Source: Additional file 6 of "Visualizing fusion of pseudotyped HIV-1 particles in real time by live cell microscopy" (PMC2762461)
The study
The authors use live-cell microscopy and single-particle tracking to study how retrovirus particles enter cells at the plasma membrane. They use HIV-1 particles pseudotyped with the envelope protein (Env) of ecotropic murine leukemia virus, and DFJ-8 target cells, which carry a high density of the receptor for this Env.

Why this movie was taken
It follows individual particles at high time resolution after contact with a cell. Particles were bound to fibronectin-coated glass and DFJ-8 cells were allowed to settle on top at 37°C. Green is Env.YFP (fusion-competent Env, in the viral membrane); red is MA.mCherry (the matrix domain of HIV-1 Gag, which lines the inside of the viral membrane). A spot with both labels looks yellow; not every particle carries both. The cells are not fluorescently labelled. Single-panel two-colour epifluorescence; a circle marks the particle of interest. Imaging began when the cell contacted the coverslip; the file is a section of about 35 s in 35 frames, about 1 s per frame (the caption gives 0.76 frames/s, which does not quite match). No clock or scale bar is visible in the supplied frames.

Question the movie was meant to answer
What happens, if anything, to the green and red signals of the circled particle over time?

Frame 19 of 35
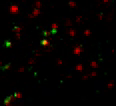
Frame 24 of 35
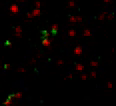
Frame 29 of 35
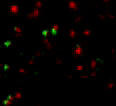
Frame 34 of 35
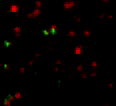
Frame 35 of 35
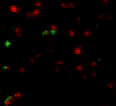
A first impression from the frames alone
A matrix-bearing particle moves in stops and runs, pausing at successive matrix spots. Seen in the frames: a lobe leaves the bright spot at 16 to 18 and the residual spot stays dim. A brightened spot appears farther up at 20 and becomes elongated or split at 22 to 24; a matrix particle then moves to a third spot, which is bright at 28 to 31. At 32 to 35 that spot shifts, stretches and dims, apparently a further departure not described in the notes. The motion is mostly in one direction with pauses at existing particles. Established knowledge: viruses can be carried along filopodia or retraction fibres by actin flow. Inference: the spots may mark attachment points along one cell protrusion. Identity across merged spots is uncertain.

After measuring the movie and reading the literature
A loosened virus particle wanders past stationary ones
In one movie, one bright virus particle comes loose from its place and wanders about 4 micrometres past two stationary particles; its path is compatible with random motion and shows no full stops, though one track cannot exclude some slowing near the stationary particles.

What cannot be tested comes first: the cell is unlabelled, nothing was perturbed, and there is one track in one movie. Why the particle moves, and whether it is under, on or in the cell, is unknown.

The movement is real. The bright matrix spot right of the circled virion is two particles about two pixels apart. From frame 15 one edges away, by frame 20 it is twelve pixels off, and by frame 28 it is near the top edge. With fixed spots subtracted, one moving spot dominates each frame except frame 19, where it is nearly lost. Light lost at the first spot (about 3,350 units) roughly matches light gained at the second (2,660) and third (2,800), so one traveller is the simplest account. Fixed spots stay put and frames are not repeated.

The stops at successive spots are not confirmed. The traveller is on the second spot for two frames, then four to seven pixels beside it; the apparent splitting is the fixed spot next to it. Near the third spot it keeps moving. Step lengths fit one random distribution, and this test finds complete pauses of two or more frames in at least 98% of simulated tracks. Spread over time (exponent 0.94) and track shape also match a random walk.

Some measurements point the other way. Steps are smaller near fixed spots (P=0.046, or 0.126 from frame 20). Leaving out the doubtful first link gives weak persistence (P=0.07-0.08). Visits to fixed spots exceed expectation at P about 0.07. One selected end point gives net motion P=0.024. I therefore put random motion at about 60%, with motor-like runs and weak slowing as live rivals.

Actin surfing fits poorly: about 2 um/min in published work against 13-18 um/min here, on a scale inferred from Figure 5A. In the one other testable movie, S5, one particle also becomes mobile among fixed neighbours, after losing Env, but its motion is directed and it visits no other spot. The 1 frame/min movies cannot test this.

The paper does not mention this bystander. It reports that mobility ended observation in 13 of 28 events and that matrix clusters sometimes moved rapidly, and plots three zig-zag trajectories. Figures 3 to 5 and Additional file 4 show nothing like stops at other particles. A 2009 review describes fast diffusion over micrometres as general for viruses on cells. What remains new is this single track and an untested hint of slowing: low interest.

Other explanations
1. Actin retrograde flow along a filopodium or retraction fibre (first reader): about 4%. Predicts a narrow line near 2 um/min (2.2 +/- 0.8 for HPV16). Here net f18-31 is 3.85 um in 13-17 s, about 13-18 um/min, with side excursions of about 10 px. A twofold error in the inferred scale would not remove the gap.
2. Directed runs, for example motor-driven movement of an internalised or fused particle: about 18%. For: f20-35 exponent 1.30 and turning (P about 0.07-0.08), directed drift in S5 (exponent 1.54, P=0.018). Against: zig-zag path, f18-35 exponent 0.94; no cytoskeletal label.
3. Separate particles entering focus in turn: about 8%. For: f19 gap, flux dip f21-27. Against: flux loss matches later gains; never two strong mobile peaks; width stays near 2 px.
4. Weak transient binding or slowing at fixed particles: about 10%. For: visits P about 0.07, slowing P=0.046-0.126. Against: no complete stop; several tests, uncorrected; one track.
5. Drift or display artefact: excluded. Static spots' SD 0.1-0.6 px; no repeated frames. Clipped blacks do limit flux accuracy.

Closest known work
Nearest: PMC2762461 (source, opened and read). Same particles, cells and frame rate; plots mobile MA trajectories (Additional file 7) and reports mobility. Differs: those particles had lost Env, this one had no clear Env from the start.
PMC2777510 (opened, passages): review; diffusion, drift and confinement are general for viruses on cells, MLV, ALV and HIV-1 listed; 'short periods of fast diffusive motions allow viruses to rapidly move over several micrometers'; surfing example 0.08 um/s.
PMC2518865 (opened, passages): HPV16 on HeLa; fast random motion with transient confinement, and actin drift at about 2.2 um/min. Same modes, different virus, much slower drift.
PMC12937800 (not opened, abstract): intracellular pause-and-run transport; relevant to rival 2.
Left as new: only this individual track, and an untested hint of slowing near fixed particles.

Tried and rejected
A single global median background left spot ghosts; zone-specific medians used. Free placement of the track gave P=0.024 for meeting static spots; replaced by anchored nulls (P about 0.07). The first report called random motion 75% likely and tested power only against a straight line; a check added two-dimensional alternatives, and probability was lowered to 60% because of the slowing result, the f20-35 persistence and the directed S5 track. First S5 circle finder failed, replaced in a check. Flux cannot decide binding because dark pixels are clipped.

